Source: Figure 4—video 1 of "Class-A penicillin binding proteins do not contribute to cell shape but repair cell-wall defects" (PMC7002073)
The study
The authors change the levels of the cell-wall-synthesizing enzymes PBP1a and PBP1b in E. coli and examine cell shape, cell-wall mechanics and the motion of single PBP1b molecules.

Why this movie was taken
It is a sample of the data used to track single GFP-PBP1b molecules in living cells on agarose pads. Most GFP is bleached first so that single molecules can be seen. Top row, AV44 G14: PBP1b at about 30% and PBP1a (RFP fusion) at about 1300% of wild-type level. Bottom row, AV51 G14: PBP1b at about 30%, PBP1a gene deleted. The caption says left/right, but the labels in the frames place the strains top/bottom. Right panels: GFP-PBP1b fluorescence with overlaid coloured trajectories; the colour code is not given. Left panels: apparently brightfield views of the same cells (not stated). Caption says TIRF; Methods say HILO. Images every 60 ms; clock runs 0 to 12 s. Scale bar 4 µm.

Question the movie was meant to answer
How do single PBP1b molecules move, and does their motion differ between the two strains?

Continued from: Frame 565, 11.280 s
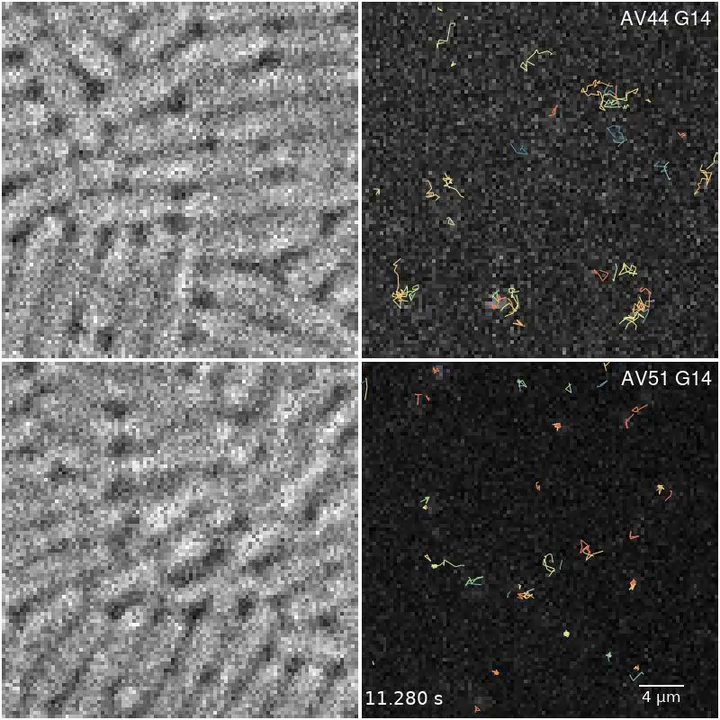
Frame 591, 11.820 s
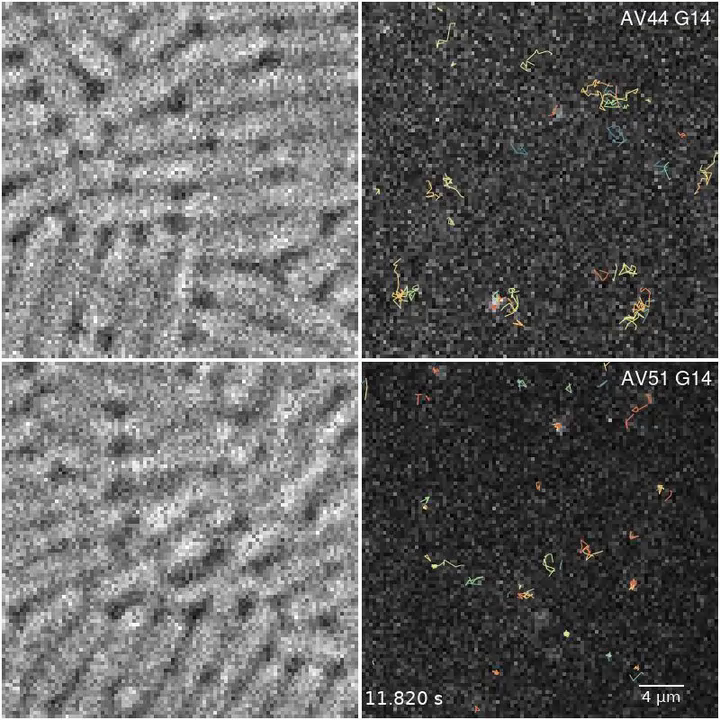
PBP1b stays captured-looking at the same site in the PBP1a-overproducing AV44 cells. Signal persists there through this half second, for about 2 s in total, and its newest steps pile up within about 1 µm. This favours holding by the wall or a partner over the slow diffusion I also allowed, although the uneven brightness could still mean successive molecules. With the tighter site seen in this strain at about 2.6 to 4.5 s, it suggests that excess PBP1a does not exclude PBP1b from its binding sites. Most other AV44 tracks do not grow, and signal only flickers near a few of them.

In the ΔPBP1a cells, signal recurs at a compact site without widening its track, as held or repeatedly captured PBP1b would. A broad, faint glow in another cell has no track, and may be an enzyme moving during the exposure or lying out of focus.

Both strains thus contain searching and confined PBP1b. PBP1a may shift the balance, but measuring that requires many more tracks than this sample provides.

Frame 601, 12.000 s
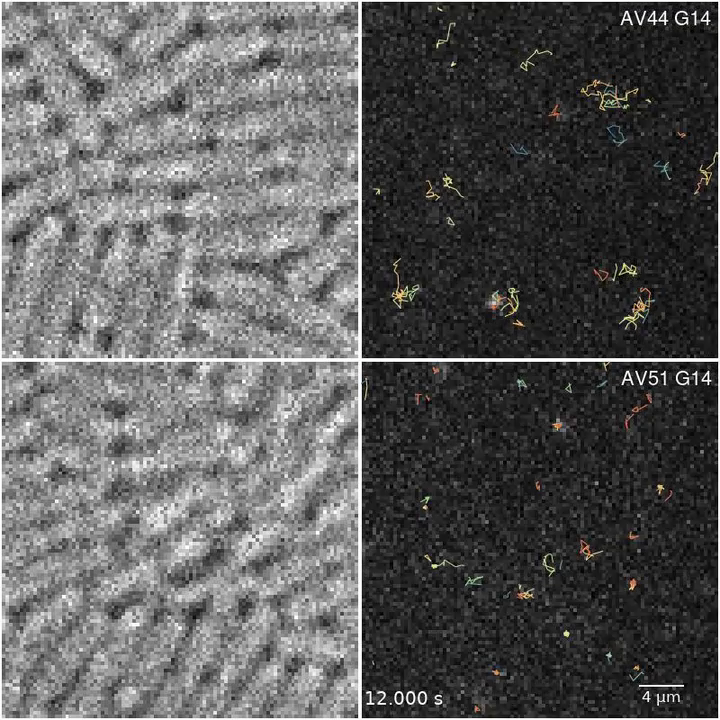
PBP1b stays confined in both strains as the movie ends. In AV44, signal at the long-lasting site continues through these 180 ms, for a little over 2 s in total, without spreading beyond its roughly 1 µm patch. This supports capture by the wall or a partner despite excess PBP1a, though successive molecules remain possible. Its duration is only a lower limit, because recording stops while it is still visible. Another AV44 molecule folds a short track back within about 1 µm, too briefly to classify. This field dims together with its noise, so PBP1b need not have been lost.

In the ΔPBP1a cells, signal at the compact site weakens and then returns in place, as a held enzyme that blinks, or repeated captures, would do. The broad glow in the other cell disappears without a track, so it remains unassigned.

PBP1b thus probably alternates between searching and binding with or without PBP1a; whether PBP1a shifts that balance needs many more tracks.

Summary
PBP1b is anchored in the inner membrane and builds and crosslinks peptidoglycan in the periplasm, so it probably alternates between searching the membrane and binding the wall or a partner. At 0 s, bleaching had left only faint candidates. By 1.56 s, single molecules left folded, undirected tracks in both strains.

Confinement also appeared early in both. In PBP1a-overproducing AV44, signal recurred at one spot from about 2.6 to 4.5 s within 0.4 µm. In ΔPBP1a AV51, one short track drawn at about 1.7 s had not grown by 6.54 s, although signal returned to it, and a new compact track formed there at 8.1 s.

By 6.06 s, many AV44 tracks spanned 1–3 µm, while several AV51 tracks stayed within about 0.7 µm. Exceptions accumulated: an AV44 knot under 1 µm (7.56 s), an AV44 tangle and a knot followed by a looping path (9.72 s), and a roughly 2 µm AV51 track (11.28 s). From about 9.2 s, AV44 signal shifted along an old track, settled at its edge and stayed to the end. Signal also remained at a compact AV51 site. Cell shape did not visibly change, since growth takes minutes.

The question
The movie answers it partly. It supports mixed PBP1b motion in both strains: local wandering without steady heading, and near-stationary periods that suggest binding but do not prove synthesis. Earlier tracking likewise found diffusive, undirected PBP1b (PMC5078992).

It does not settle whether the strains differ. Pieces of track drawn together in time spanned a median of about 1.3 µm in AV44 and 1.0 µm in AV51 by the printed bar (roughly 35 each), which would fit more binding without PBP1a. However, AV44 pieces also lasted longer, crowded AV44 tracks merge, and isolated tracks did not differ clearly. This is one field per strain. Bound fractions need many tracks, with localization error measured in fixed cells.

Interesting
1. Two AV51 sites regain signal over many seconds: one near the field edge (about 1 to 8.6 s) and one tracked from 5.5 s and lit again at 12.000 s. Each could be a long-held PBP1b or a site that captures successive molecules, such as a division or repair site. Confidence is low to moderate. Long-lived dyes on HaloTag-PBP1b, with division-ring and LpoB markers, could test this.

2. AV44 tracks pile up in a few patches, leaving other cells nearly empty. This could reflect cell-to-cell differences in PBP1b or local retention, but uneven illumination or bleaching is equally possible. Confidence is low. Mapping total GFP before bleaching and correcting for illumination would help.

3. The printed scale bar is probably about threefold too small for its label: by it, cells lie over 3 µm apart and single spots are 1.1–1.2 µm wide. An AV44 shift of about 2 µm in 0.3 s (7.860 s) would then be about 0.7 µm. That is still quick beside 0.026–0.21 µm² per second for E. coli membrane proteins (PMC5078992), but no longer demands cleaved GFP or wrongly joined molecules. Confidence is moderate. The camera's pixel size would settle it.

